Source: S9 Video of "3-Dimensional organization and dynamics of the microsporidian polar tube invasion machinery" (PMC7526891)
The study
Microsporidia are intracellular parasites whose spores hold a coiled invasion organelle, the polar tube. The authors use electron microscopy of intact spores and high-speed live imaging in three human-infecting species to study how the tube is packed, how it is fired and how cargo travels through it.

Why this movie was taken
It is one of a set of recordings of individual germination events in vitro. Encephalitozoon intestinalis spores, grown in Vero cells and purified, were mixed with germination buffer containing hydrogen peroxide (pH 9.5) and imaged at 37°C on a poly-L-lysine-coated slide; there are no host cells. Single-panel phase contrast, 60x objective, with no fluorescent marker: grey levels are optical contrast only. The movie opens with a title card. A clock in seconds is printed at upper left; what its zero marks is not stated. The set was filmed at 14–50 frames per second; the exact rate here is not given, and displayed frames may be repeated. Scale bar 10 µm.

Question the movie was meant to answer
What happens to a spore and its polar tube during a germination event in this species, and how does it change over time?

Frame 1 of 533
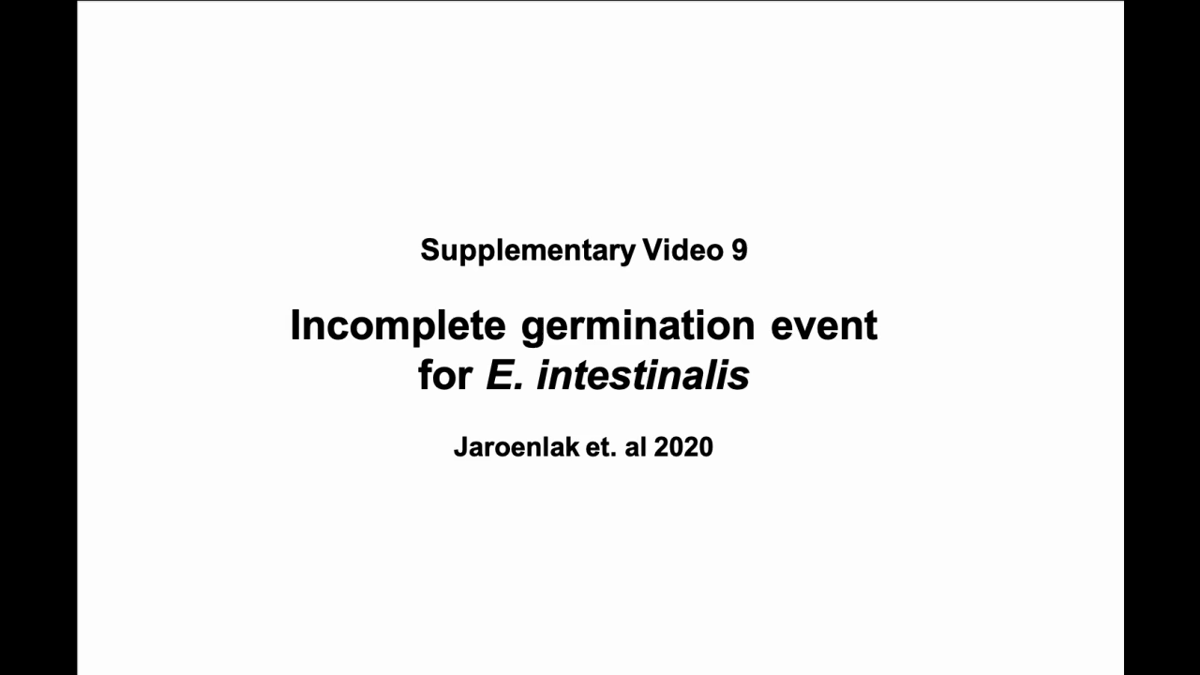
An Encephalitozoon intestinalis spore is a dormant, roughly 2 µm cell built to fire once. A protein exospore and chitin-rich endospore enclose the infectious sporoplasm with its nucleus, a posterior vacuole, and a polar tube that is fixed at the apex by an anchoring disc and coiled around the cell contents toward the posterior. From other work, a germination trigger is thought to raise pressure inside the spore, with water influx and swelling of the membranous polaroplast and posterior vacuole as the favoured contributors. The wall gives way at its thin apex, and the tube shoots out within about a second or less, probably by turning inside out like a glove finger. Sporoplasm then squeezes through this narrow conduit and emerges at the far end, which in an infection would lie in or against a host cell.

Here alkaline hydrogen peroxide buffer supplies the trigger without a host, so the movie tests the spore's own machinery. The title card calls the event "incomplete", so some step probably fails: the tube may stop short, or cargo may not be delivered. The card does not say which. No spore is visible yet, so its state, and whether its tube has begun to fire, cannot be judged.

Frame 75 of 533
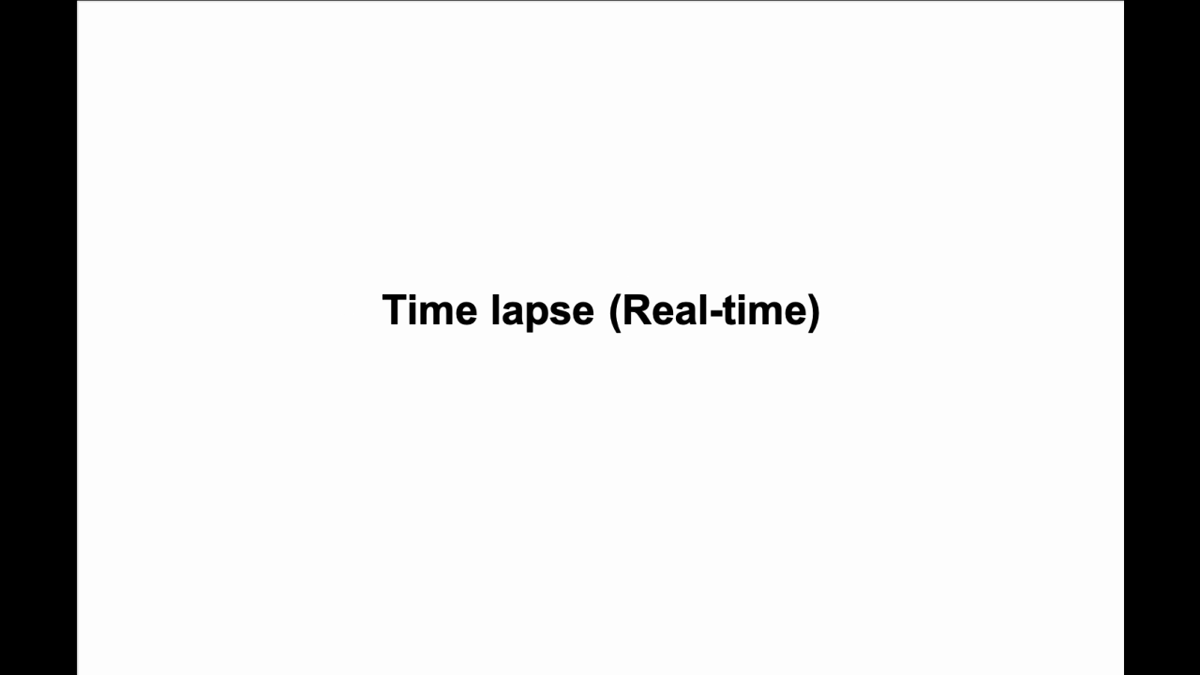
No spore is on view yet, so nothing can be said about whether its wall has opened or its tube has begun to fire. The new card says the coming sequence runs in real time, which matters because firing is a mechanical discharge of a preassembled organelle. It needs no growth or new protein synthesis, and in other recordings the tube emerges in under a second or so. At true speed, a sound spore's tube should therefore seem to appear almost at once, and any slow stretch or halt would belong to the spore rather than to the playback. That could help narrow down "incomplete": a tube that stops short would suggest lost driving pressure or a jam in the tube, whereas a fully extended tube with no sporoplasm at its tip would point to failed cargo transport.

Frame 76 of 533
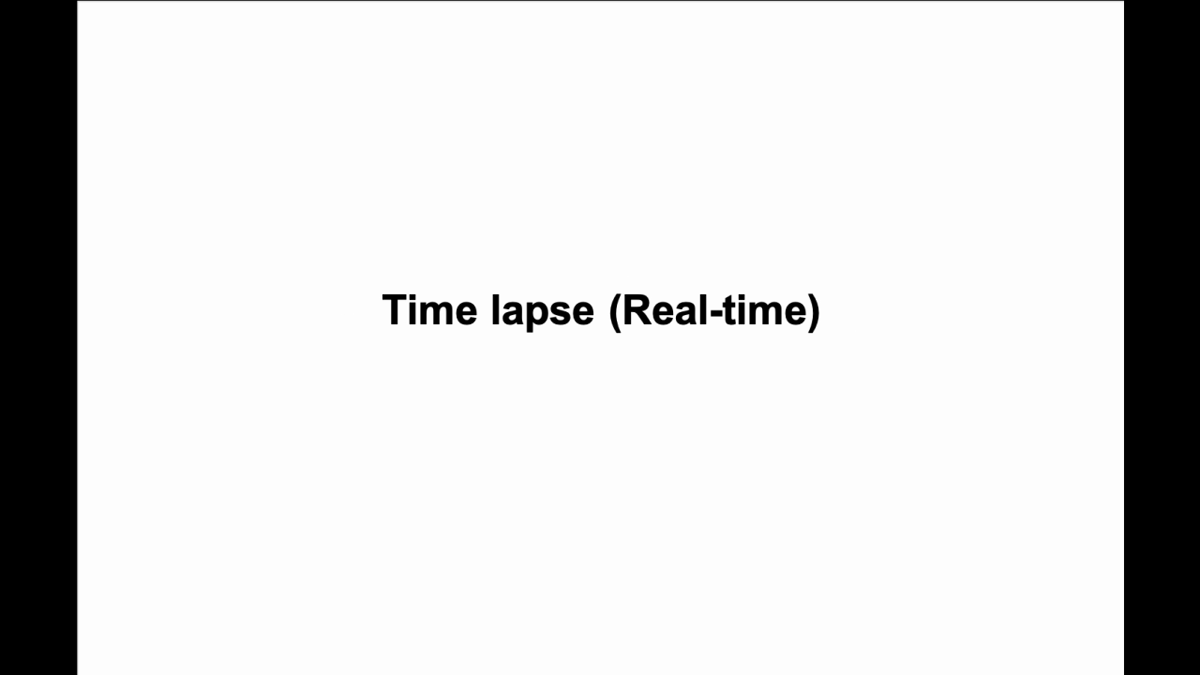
The spore is still out of view, because the same "real-time" card is showing, so this interval tells us nothing new about the state of its wall, its polar tube or its sporoplasm. The unchanged card should not be read as a lag before firing: germination delay can only be judged once a spore and the printed clock appear, and even then the clock's zero may not be the moment buffer was added. Both explanations for the "incomplete" event, a tube that stalls partway and a tube that extends but fails to deliver its cargo, therefore remain open.

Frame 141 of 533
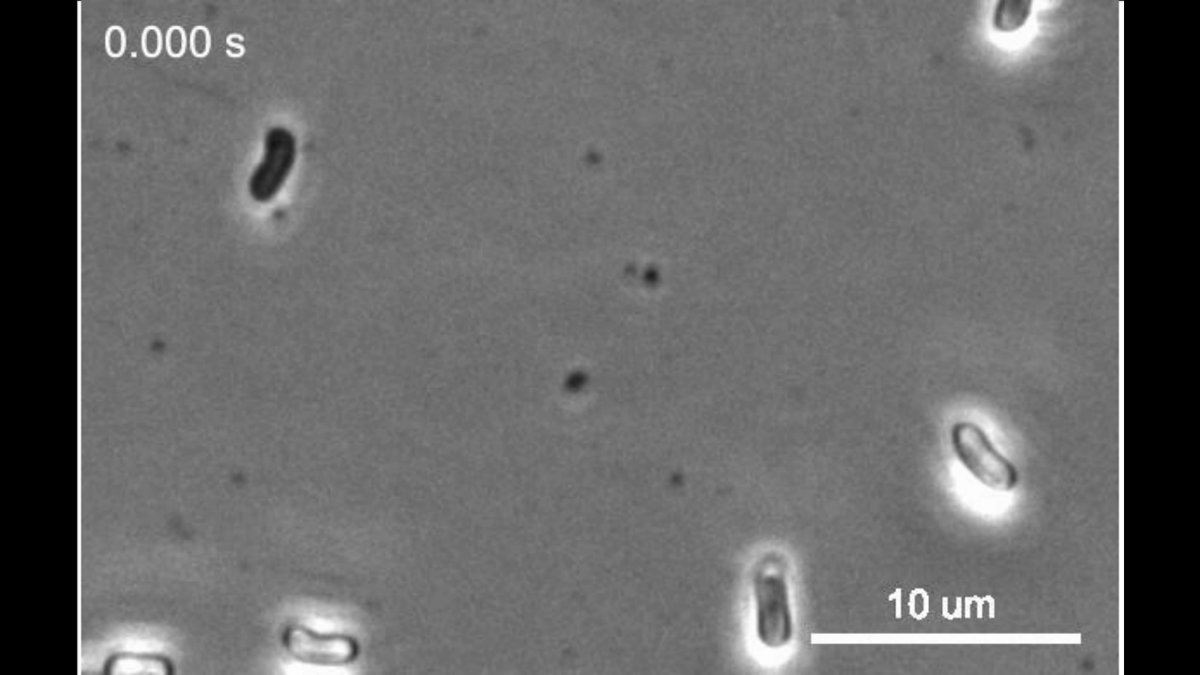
At the printed zero, the bright spores still appear to hold their polar tubes inside: no filament extends from any of them. Six spores are in view, two of them cut off by the edge, and the movie seems to open before the recorded firing.

The spores differ internally. Several have bright, refractile interiors, as expected of a dense spore with an intact wall. The one beside the scale bar is darker, with a pale zone at one end, possibly a vacuole or swollen membrane compartment, though phase contrast cannot identify it. Another is uniformly dark, and a very faint, thin filament runs from beside one of its ends to the edge of the field. This is probably its own polar tube, fired earlier, although the halo hides the point of attachment. It would make this spore a spent case and uniform darkness the look of a discharged spore. Immaturity or damage is then the less likely explanation. Which spore will fire next is not yet clear.

Measured against the scale bar, these spores are about 3 µm long, rather than the 2 µm I gave earlier.

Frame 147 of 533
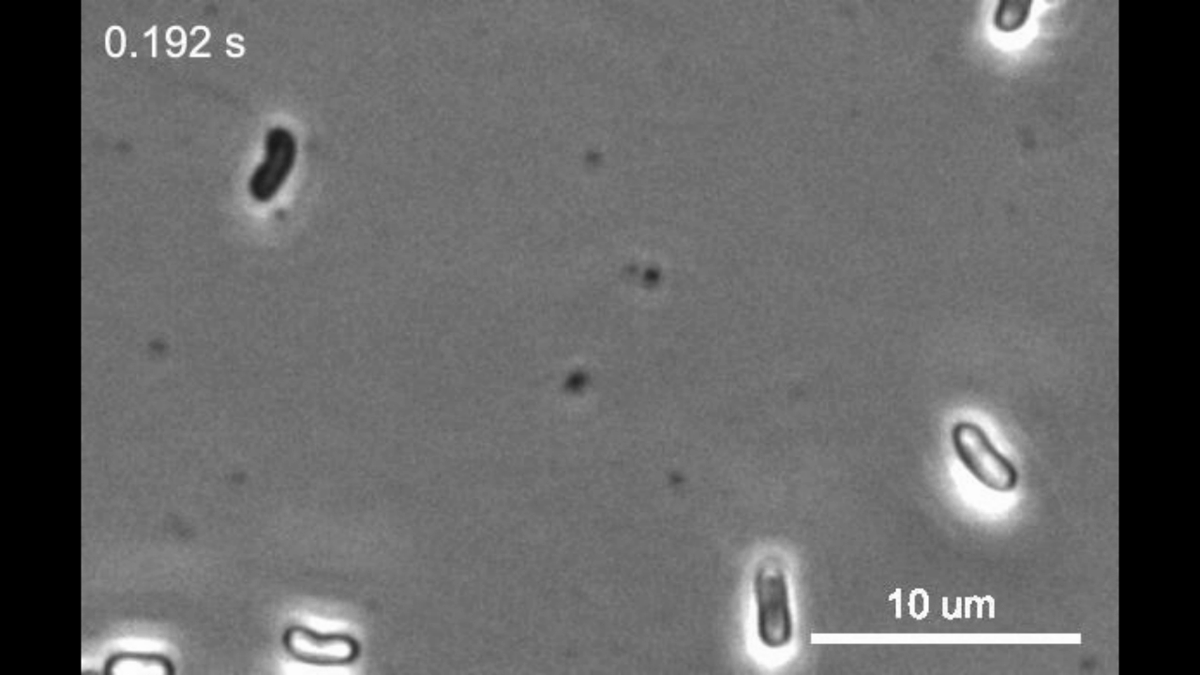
The spores stay quiescent over this first 0.19 s: no polar tube emerges from any of the fully visible ones, and none bends, shrinks or empties. Outlines of several separate spores sharpen together, which points to focus or image processing rather than a simultaneous change in wall or hydration. The spore beside the scale bar keeps a pale zone at one end, with no clear growth that would suggest a swelling compartment. The uniformly dark spore is also steady, with its faint filament unchanged, so it is not losing refractility now; it probably reached that state earlier, most simply by discharge.

Quiet on the outside does not exclude pressure building within, because a stiff chitin-rich wall could hold it with little change in shape. The clock advances 32 ms per frame here, so a firing lasting several hundred milliseconds should be caught across many frames, though its fastest phase could be sampled sparsely.

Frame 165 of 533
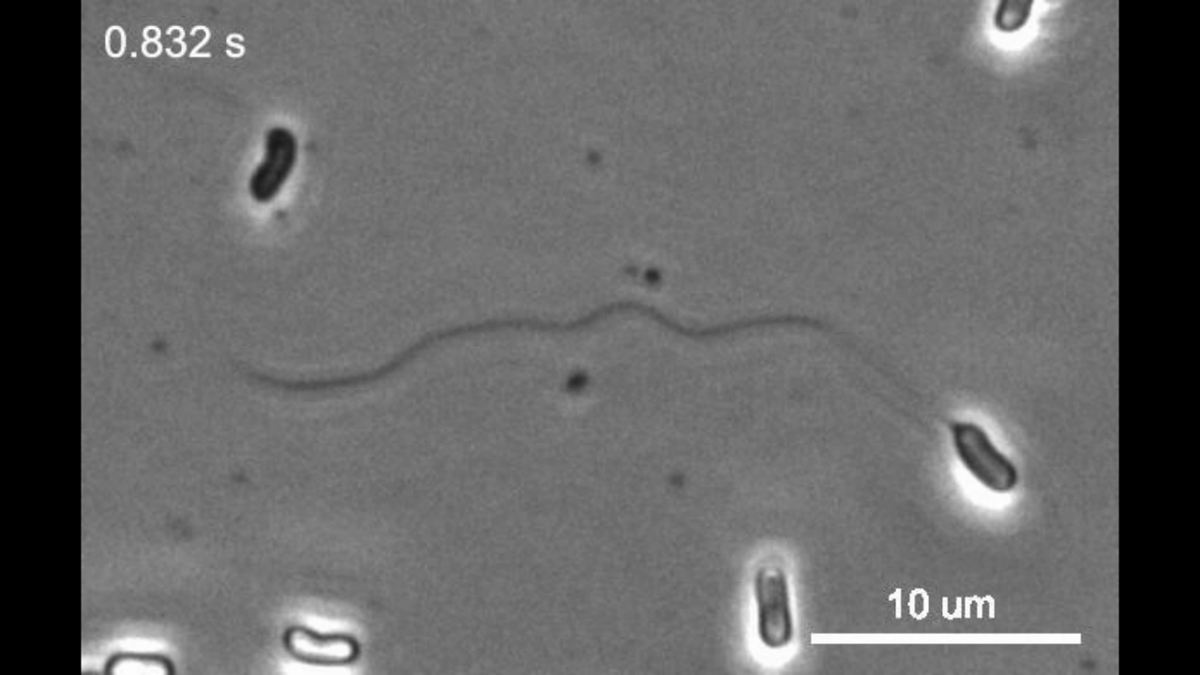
The bright, refractile spore above the scale bar fires: its apex gives way first, and the polar tube then accelerates out. The spore looks intact at 0.704 s. At 0.736 s a dark nub marks the opened apex while the interior is still nearly as bright as before. By 0.768 s about 6 µm of faint tube is out and the interior has dimmed only partly. By 0.832 s a wavy tube of about 28 µm, some nine spore lengths, runs from the apex and the interior is mostly dark. The last 22 µm came out in one 64 ms step, about 340 µm/s, far too fast for growth and consistent with pressure-driven eversion of a stored tube.

There was no resolvable swelling beforehand, so the wall probably held pressure until the apex failed. Refractility falls with, and not before, the opening of the apex, which suggests that water entry, loss of dense contents, or both accompany tube release. The early tube is faint and doubled, and lies 2–3 µm to one side of the course that stretch takes at 0.832 s. The part next to the spore is therefore probably lifted off the slide and free to swing. No sporoplasm is visible at the tip yet.

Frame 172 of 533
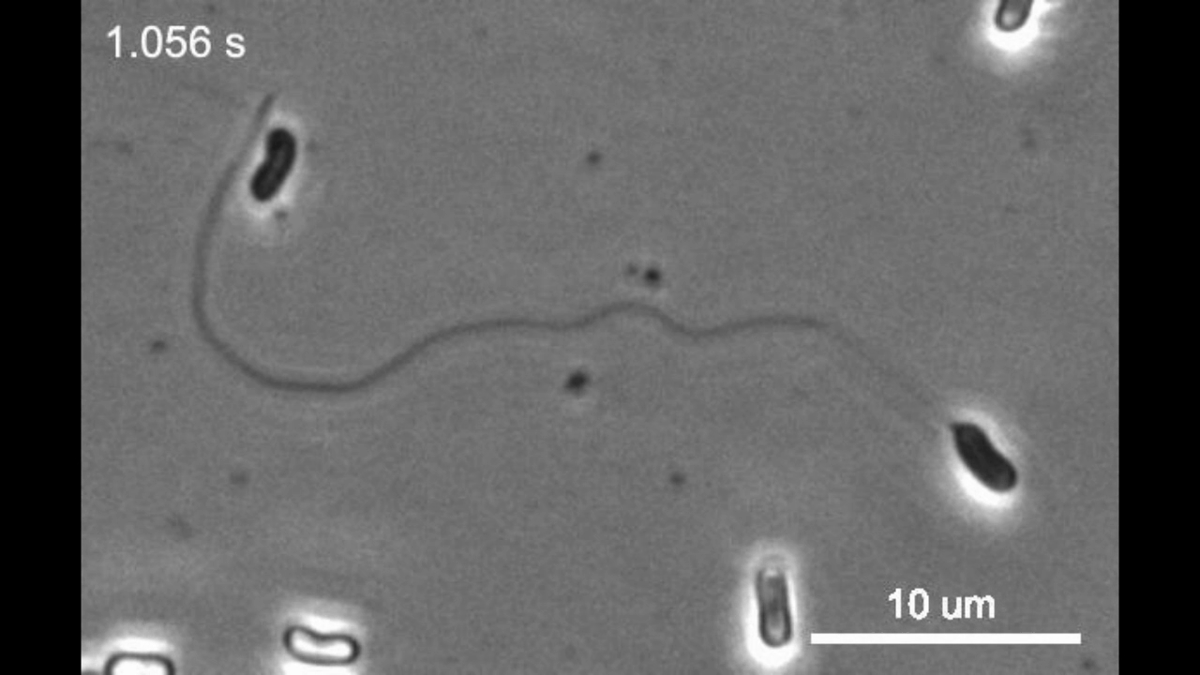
The polar tube finishes extending, and what is probably cargo then moves along it and stalls partway. The tip adds about 10 µm by 0.864 s (over 300 µm/s), only 1–2 µm more by 0.896 s, and then holds at about 40 µm, so the whole discharge fits within 0.2 s. A darker, denser stretch then travels down the standing tube. It lies about 11 µm from the spore at 0.896 s, 17 µm at 0.928 s, 20 µm at 0.960 s and 24–25 µm at 0.992 s, roughly 150 µm/s on average. There it stops, about 60% of the way along. Phase contrast cannot identify it, but sporoplasm or its nucleus is the natural candidate.

The part of the tube already laid down on the slide keeps its bends while the tip advances, as expected if tube material turns inside out at the tip, though adhesion could also hold it. The spore body has done most of its darkening by the time the tip stops and goes on darkening a little as contents leave or water enters. It now resembles the uniformly dark neighbour. The doubled stretch near the spore persists while still, as expected of a tube raised out of focus. No sporoplasm swells at the tip.

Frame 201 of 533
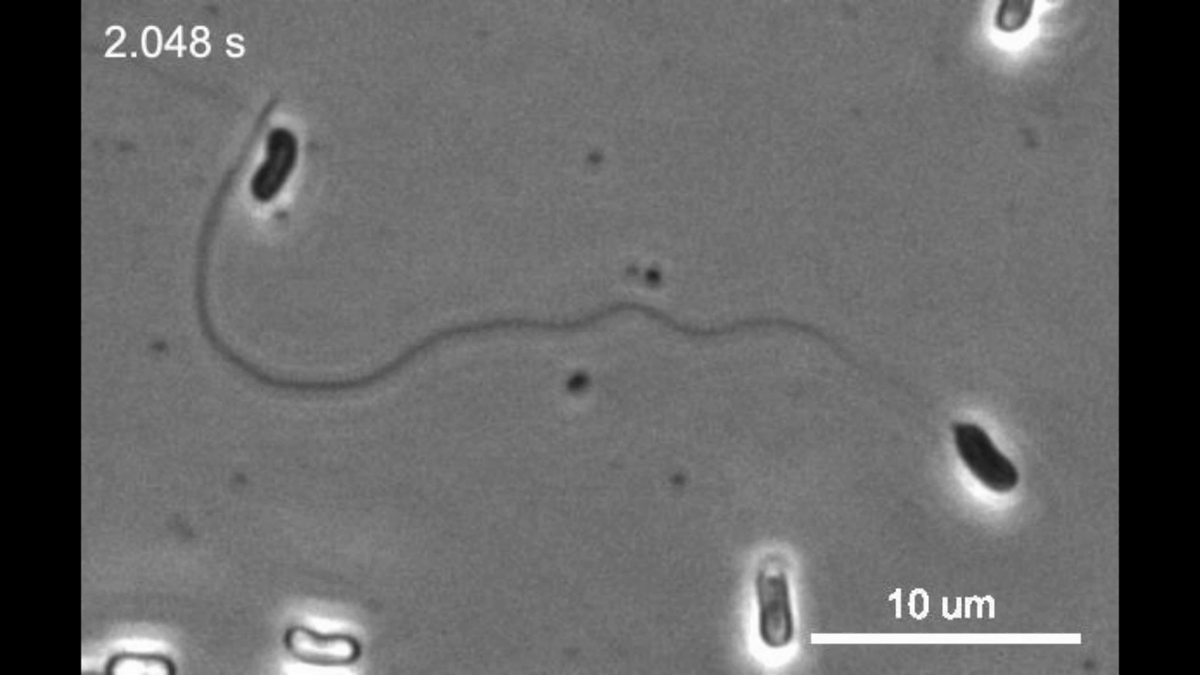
The polar tube keeps its length and its contents, with no sign of delivering cargo. For more than a second its tip next to the dark neighbouring spore neither lengthens nor swells into a sporoplasm droplet. The denser stretch stays parked about 25 µm from the spore, and the whole tube stays as dark as when it stopped. In a complete germination of this species from the same set, a droplet appears at the tip within about 0.1 s of full extension and the tube fades to roughly half its contrast as it empties. Here neither happens, so cargo is probably lodged in the tube, although some may remain in the spore.

The stretch near the fired spore shifts sideways by about half a micron and its bend softens, while the far loop drifts slightly, as expected of a flexible tube relaxing where it is loosely held. The fired spore is uniformly dark, but a successful spore darkens in the same way, so darkness does not report delivery. In Vairimorpha necatrix the tube shortens after cargo emerges, and 9% of germinations ejected no sporoplasm and did not shorten (PMC10931468). The absence of shortening fits that class, but weakly, because the complete germination of this species also shows no obvious shortening. Late delivery remains possible.

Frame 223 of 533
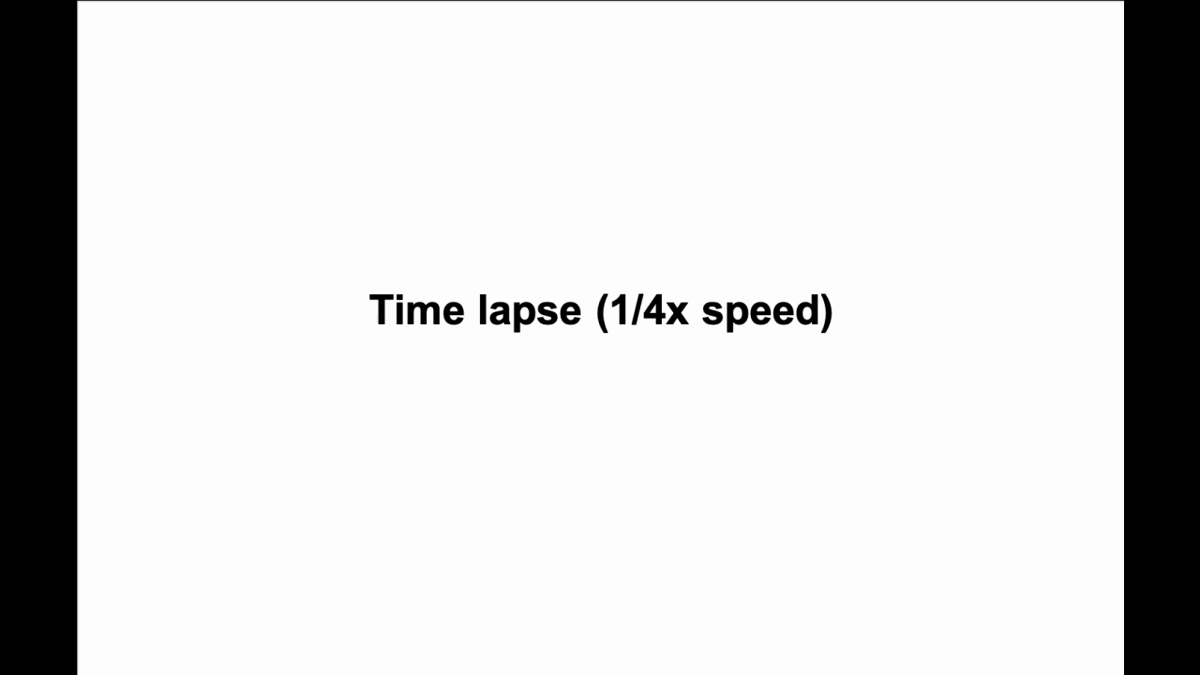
The fired spore is out of view, so this interval gives no new evidence for cargo delivery. When last seen, at 2.048 s, its tube was about 40 µm long and still dark along its length, with a denser stretch parked partway and no sporoplasm at the tip. The card announces quarter-speed playback, probably a replay of the same germination, so a second firing should not be counted unless the clock and neighbouring spores show a different event.

Slowing the playback cannot reveal anything between the original images about 32 ms apart, and the printed clock must set all rates. It can still be used to re-check the order already seen: apex opening, tube advancing as the spore darkens, and a dense stretch moving on after the tip has stopped. That last step separates cargo movement from the push that drives eversion.

Only the tube's halt is shown, so some stored tube could remain inside the spore. A partial jam of the tube is possible alongside failed cargo transport.

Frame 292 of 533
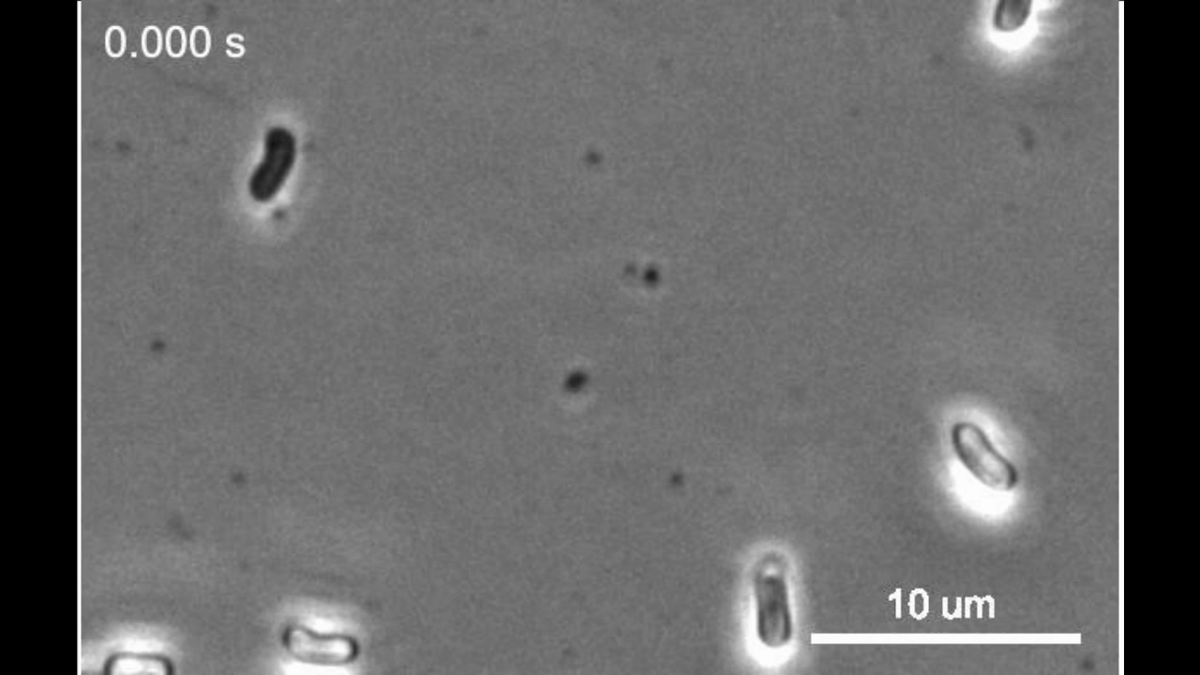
The same germination is being replayed from before discharge: the clock is back at 0.000 s and the same spores lie in the same positions, including the dark one and the one with a pale zone at one end. The spore above the scale bar, which we have already seen fire, is again bright and refractile within a continuous dark outline, with no tube outside. This is its baseline, not a recovery, since a fired tube is not known to be taken back in and reloaded.

At about 3.2 µm long, this spore must store a filament that later gives a tube of about 40 µm, so most of it has to be coiled. The stored filament may itself be shorter than the fired tube, because extended tubes are reported to be much longer than the filament inside the spore (PMC10381864). Neither the coils nor the anchoring disc is resolved here. Nothing at either pole announces the coming rupture, and its bright neighbours, presumably in the same buffer, look equally ready yet did not fire during the real-time pass. Individual spores therefore probably differ in the internal step that leads to firing.

